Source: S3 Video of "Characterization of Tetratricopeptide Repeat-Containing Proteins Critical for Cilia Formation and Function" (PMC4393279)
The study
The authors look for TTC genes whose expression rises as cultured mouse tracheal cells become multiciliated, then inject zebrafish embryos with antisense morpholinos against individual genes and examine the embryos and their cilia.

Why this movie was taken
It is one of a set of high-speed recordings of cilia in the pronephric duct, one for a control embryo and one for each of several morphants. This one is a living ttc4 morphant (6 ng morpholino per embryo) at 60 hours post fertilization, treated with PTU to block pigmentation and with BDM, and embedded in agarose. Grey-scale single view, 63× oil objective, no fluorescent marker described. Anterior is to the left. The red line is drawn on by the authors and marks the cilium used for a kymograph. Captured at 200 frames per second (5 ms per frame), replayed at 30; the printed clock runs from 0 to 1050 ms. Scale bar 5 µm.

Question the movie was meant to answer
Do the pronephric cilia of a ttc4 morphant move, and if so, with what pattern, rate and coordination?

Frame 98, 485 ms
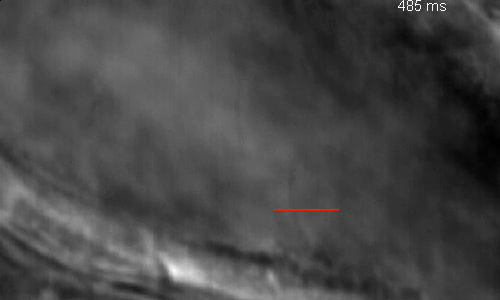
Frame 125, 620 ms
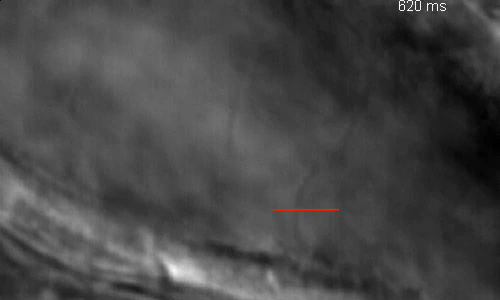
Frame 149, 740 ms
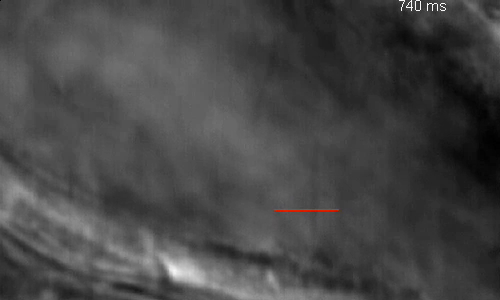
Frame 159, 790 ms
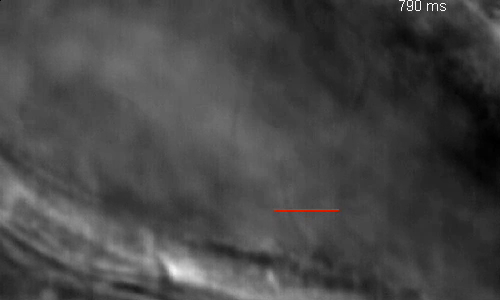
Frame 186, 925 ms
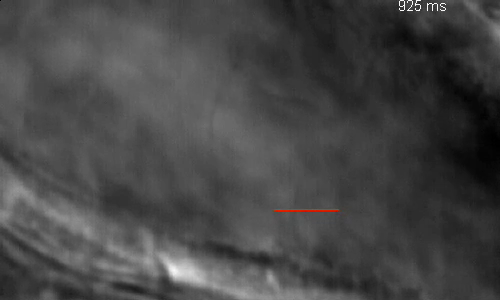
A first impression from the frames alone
One anterior stroke fails but its time slot is kept. Seen: after a full anterior stroke near 625 ms, the lower shaft stays tailward from about 650 to 680 ms. It then moves only about 0.7 µm at 700-705 ms instead of the usual 2-3 µm, and makes a full stroke near 780 ms. The full strokes are about 155 ms apart, close to two cycles, with the feeble one between them. Inference: the rhythm and the growth of the bend may be separable, as if motor switching began on time but too little sliding built up. A mechanical block or opposing flow is the alternative. The anterior cilium kept beating, so the cause was local.

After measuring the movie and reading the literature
One feeble cilium stroke, nearly on schedule
In one zebrafish kidney-duct cilium with ttc4 knocked down, one stroke out of fourteen reached only about a third of its usual size in the lower shaft, and the next full stroke came about a tenth of a cycle late rather than at an obviously new time.

What is missing comes first. This is one weak stroke of fourteen, in one cilium of one embryo. No repeat, rescue, second ttc4 recording or 3D view exists, so neither cause nor a link to ttc4 can be tested here.

A cilium bends by sliding microtubules first on one side and then on the other; switching sides sets the rhythm. The first reader saw one stroke nearly vanish while its time slot stayed. I traced the marked cilium to check both halves.

The weak stroke is real. The cilium beats at 13.6 Hz. At row 225, twelve strokes average 2.63 µm and the one at 702 ms is 0.75 µm, at about half the usual speed. Higher up it is about 0.4 of normal. Drift and repeated frames are excluded, and the shaft is dark and sharp at the weak peak.

The kept slot is only approximate. Extrapolation gives 696 and 769 ms; the peaks come at 702 and 778. That error is the largest of eight comparable predictions. A random restart would come this close about one time in four. The record therefore fits a near-kept rhythm but cannot establish a clock.

The departure begins at the base. At all eight thresholds it moves from the lowest to the highest row. Because ordinary bends travel that way too, this speaks against a block at the tip without naming an internal motor fault. When it begins, the posterior cilium is 2.83 µm away, within the usual range. Its later closest approach, 1.61 µm, was exceeded in two cycles whose next strokes were not weak.

Other measurements sit awkwardly. The tailward swing just before was the smallest of thirteen in the lower shaft, and the weak bend ran up faster than any other, so the cycle was unusual before and after the hold. The anterior cilium made a weak swing near 645 ms, so shared flow remains open.

The control missed none of about forty beats, in a test shown to detect a single frozen beat, though it beats nearly three times faster. The ttc25 cilium stalls and loses its rhythm.

The paper reports impaired, unsynchronized, slower beating. Its half-second ttc4 strip appears to end before the event. Algal work already treats beat size and timing as separately noisy. What is new is one traced example. Long recordings with many failed strokes are needed to learn whether reversal can be timed without a full bend.

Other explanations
1. Flow or contact, including out of focus (about 30%). For: other cilia lie nearby; the tip appears to meet the posterior cilium at 700-705 ms, and in this cycle its smallest gap is 1.61 µm, third smallest of 13. The anterior cilium made a weak swing near 645 ms, just before. Against: two cycles came closer (1.16 and 1.57 µm) and the strokes after them were not weak; this cycle's closest approach, at about 690 ms, falls after the base departed; the upper cilium swept on schedule at 600, 685, 770 and 845 ms; the anterior cilium's weak swings at 155, 390 and 810 ms had no such effect. Flow was not measured.
2. Full stroke hidden by tilt of the beat plane (about 12%). For: only a projection is recorded. Against: strongest contrast of 14 strokes at rows 215 and 225, within range above. Not excluded without 3D.
3. Video or tracking artefact (under 3%). Seen in raw frames and in kymographs at many heights.

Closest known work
Nearest: PMC7616081 (opened at passages). Chlamydomonas beat size and timing are modelled as separately noisy, and beating recovers after a fluid pulse. Same: size and timing can vary separately. Differs: alga; no single failed stroke with kept slot in the passages read.
PMC3973360 (opened at passages): phase slips with a reduced envelope at higher rate. Differs: rate and phase change.
PMC6249098 (opened at passages): review; a bend-initiating signal spreads base to tip, and starting and completing a bend may need different dyneins. Differs: no time record of a failed stroke.
PMC6008050 (opened at passages): zebrafish dynein-assembly mutants, irregular cilia and unstable sperm bends. Differs: no phase of a missed beat in the passages read.
PMC3562218 (opened at passages): patients' cilia with reduced strokes, as averages.
What is left as new: one traced weak stroke in a fish kidney-duct cilium, with its base-to-tip course and its timing error. All ten searches were used (a check refused an eleventh).

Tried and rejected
Tip obstruction as trigger: not favoured (2 of 12 other cycles came closer to the posterior cilium; base departs first).
Exactly kept slot: rejected; the timing error is the largest of 8.
Stroke size against cycle length: r = 0.41 over 12 cycles, not meaningful.
Phase relation to posterior and anterior cilia: no clean rate obtained, so untested.
Arc length as a tilt test: invalid, because its end rows were fixed.
Anterior cilium as proof of a local cause: weakened; it is itself irregular.
Correction to my first version: contrast was not at or above usual at every row during the hold; rows 190 and 200 were slightly weaker.

